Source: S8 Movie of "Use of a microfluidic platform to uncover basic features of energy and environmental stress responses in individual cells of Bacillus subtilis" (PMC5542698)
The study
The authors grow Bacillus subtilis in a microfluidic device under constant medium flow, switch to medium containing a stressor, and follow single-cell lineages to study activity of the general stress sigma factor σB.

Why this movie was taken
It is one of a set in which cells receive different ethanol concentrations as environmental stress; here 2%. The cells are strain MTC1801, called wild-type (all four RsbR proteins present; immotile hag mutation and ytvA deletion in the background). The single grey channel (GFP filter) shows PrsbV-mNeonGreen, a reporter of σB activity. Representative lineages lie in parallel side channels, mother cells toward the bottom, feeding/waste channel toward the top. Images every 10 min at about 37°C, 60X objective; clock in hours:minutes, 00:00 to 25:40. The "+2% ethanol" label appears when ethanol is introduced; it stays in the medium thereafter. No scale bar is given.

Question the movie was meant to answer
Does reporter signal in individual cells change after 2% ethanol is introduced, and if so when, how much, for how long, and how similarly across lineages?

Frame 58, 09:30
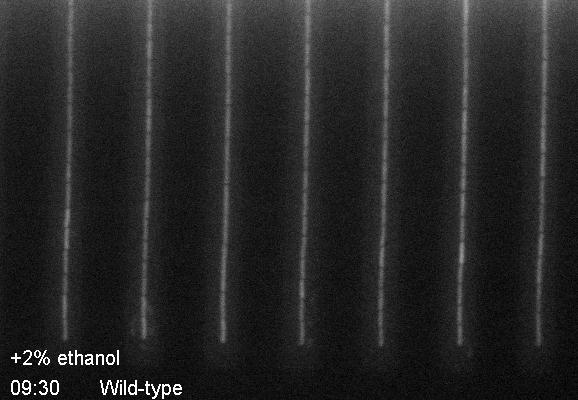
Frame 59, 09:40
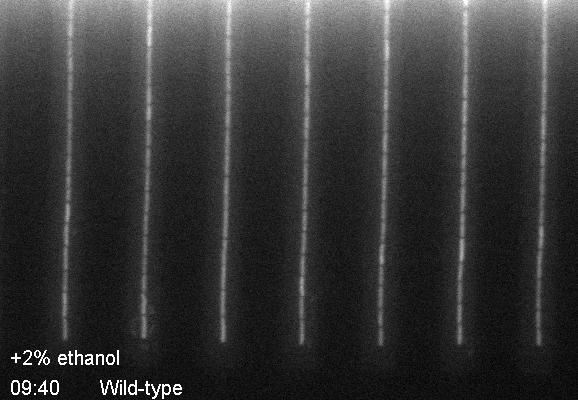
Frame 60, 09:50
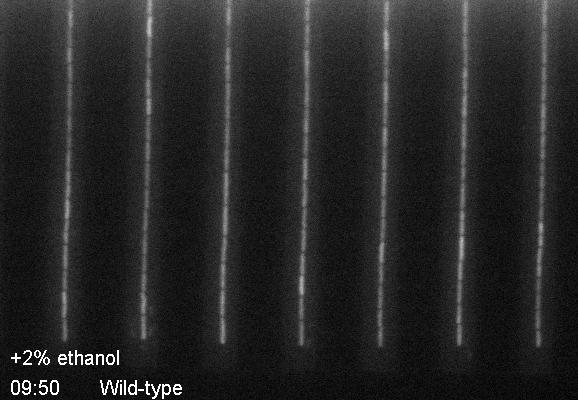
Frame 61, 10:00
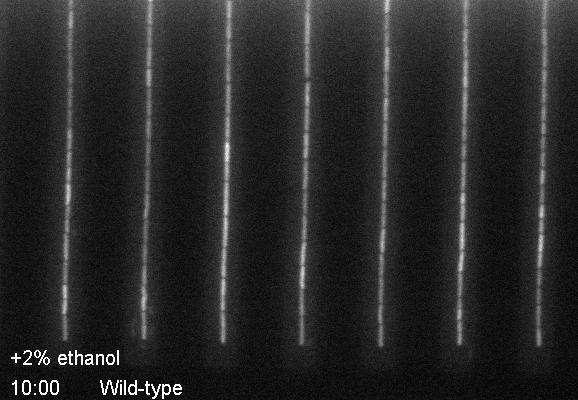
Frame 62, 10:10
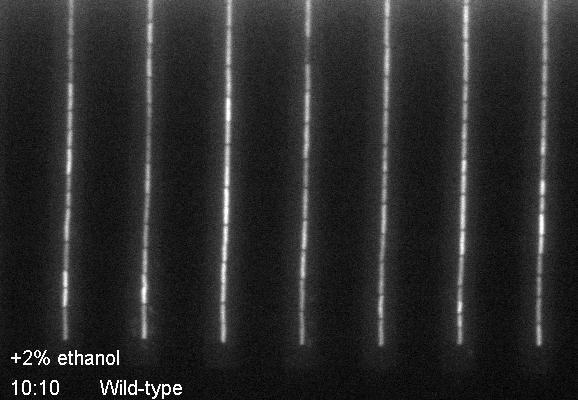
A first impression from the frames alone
The first step of the shared reporter rise could come from lost dilution and need not be σB activation. Reporter rises by about a fifth at 09:40, in the same interval in which growth nearly stops. A stable reporter made at a constant basal rate in cells doubling every 30 min would rise by about 20% in 10 min if dilution stopped and synthesis continued, so no σB release is needed for this step. Reporter then holds level during the second arrested interval, so basal production may also have faltered, or some of the first step was stray light. The first rise that clearly needs extra production is the almost 30% gain by 10:00 and the further gain by 10:10, while growth was restarting. The true σB onset may therefore be 10-20 min later than the intensity suggests. Autofluorescent background makes the arithmetic approximate.

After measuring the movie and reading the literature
First reporter step is partly lost dilution
In the 2% ethanol movie the stress reporter first brightens by a quarter just as all seven rows of bacteria stop growing for about 20 minutes, so roughly a third to 60% of that step can be ordinary protein piling up, while a weak early stress response cannot be ruled out for the rest.

The decisive test, a constitutive mNeonGreen strain through the same switch, is not among the movies, and one result goes against the simple reading: in 0 of 17 earlier intervals was reporter production as high as in the first step.

What is seen is firm. In 7 of 7 wild-type lanes growth falls from about 0.2 per 10 min to 0.05 and 0.03 in the intervals ending 09:40 and 09:50, then returns to 0.13 and 0.20. The same cells gain 25%, 4%, 28% and 28% in those four intervals. A flash from the feeding channel affects frame 59 only, but the first step is similar at every depth, so stray light is at most a minor part.

A stable reporter made steadily in arrested cells must accumulate. A constant-synthesis model using measured growth explains about 60% of the first step if there is no autofluorescence and 31% if autofluorescence is 20 grey levels, the limit set by the dimmest cells. Over both arrested intervals it explains 54-104%. Production over the two intervals averages 0.91 of basal (0.80-1.00) at zero autofluorescence but 1.37-1.68 at 15-20 levels. So lost dilution contributes, but whether it suffices depends on a background nobody measured. Production then reaches 2.7-5.0 times basal at 09:50-10:00 under every assumption: this is the first rise that clearly needs sigma-B.

A weak early release remains possible. In RsbRA-only cells at 2% production is 3.3 times basal at 09:40-09:50, and in 4% ethanol it is 1.9 times at 09:50-10:00 before 6.4 times at 10:00-10:10, both without a pause.

The pause occurs in none of 4 other usable movies (1%, 4%, delta-rsbU 2%, RsbRA-only 2%). Absence at twice the dose argues against ethanol as its cause. The manual pump changeover, with about 50 min to arrival, is a plausible cause, but flow was not observed.

The paper plots intensity (Fig 3) and separately a smoothed division-time bump for this condition (S6 and S11 Figs). In the passages read it does not combine them. S3, S7 and S8 Figs, which by caption include this experiment, were not opened because calls ran out. The principle is known (PMC3847955); only its estimate in this one movie is new.

The consequence is modest: onset may be read 10-20 min early in this recording, and the main spike stands. The authors' own red mNeptune channel could settle it.

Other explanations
(a) Weak early sigma-B release at 09:30-09:40, by ethanol (RsbU) or energy stress during the stall (RsbP), on top of lost dilution: about 45%. For: production 1.4x basal, 1.8-2.6x if autofluorescence is 10-20, above all 17 earlier intervals; RsbRA-only cells at 2% reach 3.3x at 09:40-09:50, and 4% cells 1.9x at 09:50-10:00 before 6.4x. Against: production falls to 0.42-0.74x in the next interval, though arrested synthesis with maturation lag would allow that. (b) Stray light in frame 59: about 8% as main cause, plausible as a minor part. Against: same step at all depths, signal stays up in frame 60. For a minor part: model shortfall is in frame 59 only and the 60/59 ratio falls from 1.04 to 0.93-0.97 toward the mouth. (c) Focus or autofluorescence change on arrest: about 5%; septa look sharper from frame 59. (d) Basal synthesis faltering in the second arrested interval: possible, 0.42x (0.32-0.53), but stray light in frame 59 would give the same pattern.

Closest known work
Nearest opened: PMC3847955: concentration of a stable unregulated protein goes as synthesis over growth rate, and synthesis itself falls at slow growth; same principle, E. coli steady states, no sigma-B or switch. PMC5542698 (source, opened) plots reporter and division time separately. PMC9765535 (opened, keywords only, no match), PMC10900884 (opened, keywords; fitness) and PMC10431680 (opened, keywords; pulse model with constant dilution) do not treat it in what I read. PMC2862951 (abstract only): rsbV promoter induced by ethanol and carbon starvation. Left as new: only the estimate for this one movie that part of the first step is lost dilution during a growth stall.

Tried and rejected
First passes misplaced lane bottoms and overstated growth; repeated with corrected bottoms. Single-segment test (49 segments) whether those gaining most in step one burst later: rho -0.23, p 0.12 in S8, but also negative where the first step is real activation (RsbRA-only -0.38, 4% -0.47), so it does not discriminate. Delta-rsbU as dilution control: growth slows gradually from about 0.31 to 0.25, reporter goes from about 33 to 50 and production to 1.2-1.6x basal, so there is no arrest and it is not a pure dilution case. S11 baseline production is noisy (scatter 0.36 of basal). S5 too dim, dominated by feeding-channel glow. My first submitted draft called lost dilution the larger part of the 09:40 step; the model in a check supports that only at low autofluorescence, so it is narrowed here. That draft also dated the 6.4x production at 4% ethanol to 10:00; it is 10:00-10:10.

